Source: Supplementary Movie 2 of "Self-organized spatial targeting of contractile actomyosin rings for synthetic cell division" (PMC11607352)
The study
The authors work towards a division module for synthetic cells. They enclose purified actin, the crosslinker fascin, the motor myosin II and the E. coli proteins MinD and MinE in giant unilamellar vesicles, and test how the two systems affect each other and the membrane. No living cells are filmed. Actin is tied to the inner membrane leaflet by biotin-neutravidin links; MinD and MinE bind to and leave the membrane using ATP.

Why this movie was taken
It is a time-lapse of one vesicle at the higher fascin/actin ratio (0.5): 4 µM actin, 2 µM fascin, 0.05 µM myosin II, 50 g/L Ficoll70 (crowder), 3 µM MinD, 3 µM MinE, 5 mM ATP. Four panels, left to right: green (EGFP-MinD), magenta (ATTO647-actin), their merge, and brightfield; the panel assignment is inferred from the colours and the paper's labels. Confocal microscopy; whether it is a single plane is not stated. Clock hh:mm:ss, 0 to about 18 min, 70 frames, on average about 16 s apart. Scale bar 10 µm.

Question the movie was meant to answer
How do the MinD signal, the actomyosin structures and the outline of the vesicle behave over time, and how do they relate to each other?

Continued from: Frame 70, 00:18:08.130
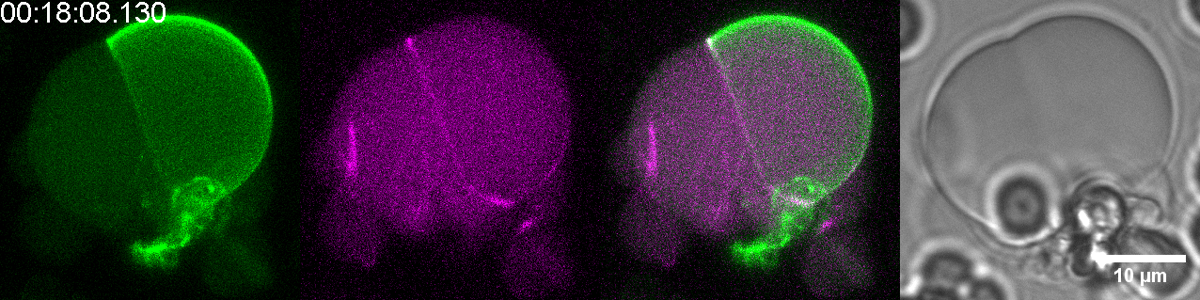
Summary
MinD binds the membrane using ATP, and MinE, unlabelled here, drives its release. Fascin bundles actin, which is tethered to the membrane and can be pulled by myosin. At 0:00 MinD capped one lobe of a two-lobed vesicle, ending where an actin bundle meets the notch. After minutes of near-stasis, the cap's lower flank began to fade at about 3:09 and MinD moved to the opposite lobe by 4:12. It returned between 6:34 and 7:06, with both lobes briefly coated each time. From 8:40 to 9:59 release began again near the base but stalled. The lower flank partly recoated, and the cap then stayed on that lobe until 18:08, about eleven minutes after forming.

The bundle persisted, while its anchor moved over roughly 4–5 µm and the cap's edge followed. A denser actin rod tilted back and forth, even while MinD held still. The notch stayed shallow throughout, about 0.25–0.5 µm deep. What changed was the tilt of the outline: between 7:05 and 9:59 the lobe holding the last cap rose by more than 1 µm and the notch slid toward the other lobe.

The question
The movie answers partly. MinD clearly reversed twice and then became stationary. Its edge coincided with the actin bundle on either lobe and followed it when the anchor moved. In both switches the bundle slid 1 µm or more toward the lobe MinD was leaving, that is, away from the newly coated one. MinDE patterns on flat membranes drive biotin-anchored streptavidin out of MinD-rich zones [PMC6158289], so Min could be pushing the tethered actin. However, after the first switch the bundle recoiled at 4:43–4:59 without a MinD change, and it slid again at 8:56–9:59 while the cap was retreating, so cause is unproven. The rod's turns had no consistent timing to the switches. Lobe height gives only a weak link to MinD: the second lobe sank while MinD left it, but stood high again from 5:15 to 6:34 while bare. The actin holds a furrow, yet constriction did not progress to division. One vesicle without Min-free or actin-free comparisons cannot separate pinning, pushing, tension and membrane flow.

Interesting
First, the bundle is probably part of a hoop on the membrane, not a cable or septum across the lumen. In the first phase the MinD border follows a closed loop, the bundle on one wall and a second actin strand on the other, with intermediate haze between them. The images look like projections through depth, so the haze is MinD on the near and far walls. Confidence is moderate to high. Single slices with a membrane dye would test it.

Second, the pattern locked after early switches. A sister vesicle with less fascin (Supplementary Movie 3) also switched several times in its first eight minutes, then held one cap until about twenty, its edge lying near actin strands. Locking is therefore not peculiar to this vesicle; halted oscillations also occur in liposomes without actin [PMC6823393]. Pinning at actin and changing Min chemistry both remain possible. Label MinE, bleach the cap to measure turnover, sever the hoop by laser, and film actin-free vesicles.

Third, release started away from the notch in the first switch and the stalled attempt, and in all three the last strong coat lay beside the notch. The new coat spread from the notch in the first switch but rose almost evenly in the second, so both wave-like and lumenal routes may operate. Confidence is moderate for the order, low for the cause.

Fourth, the rod's reversals suggest a loosely held bundle moving thermally. Confidence is moderate. Compare fast 3D imaging with and without myosin, and with fewer biotin-neutravidin links.

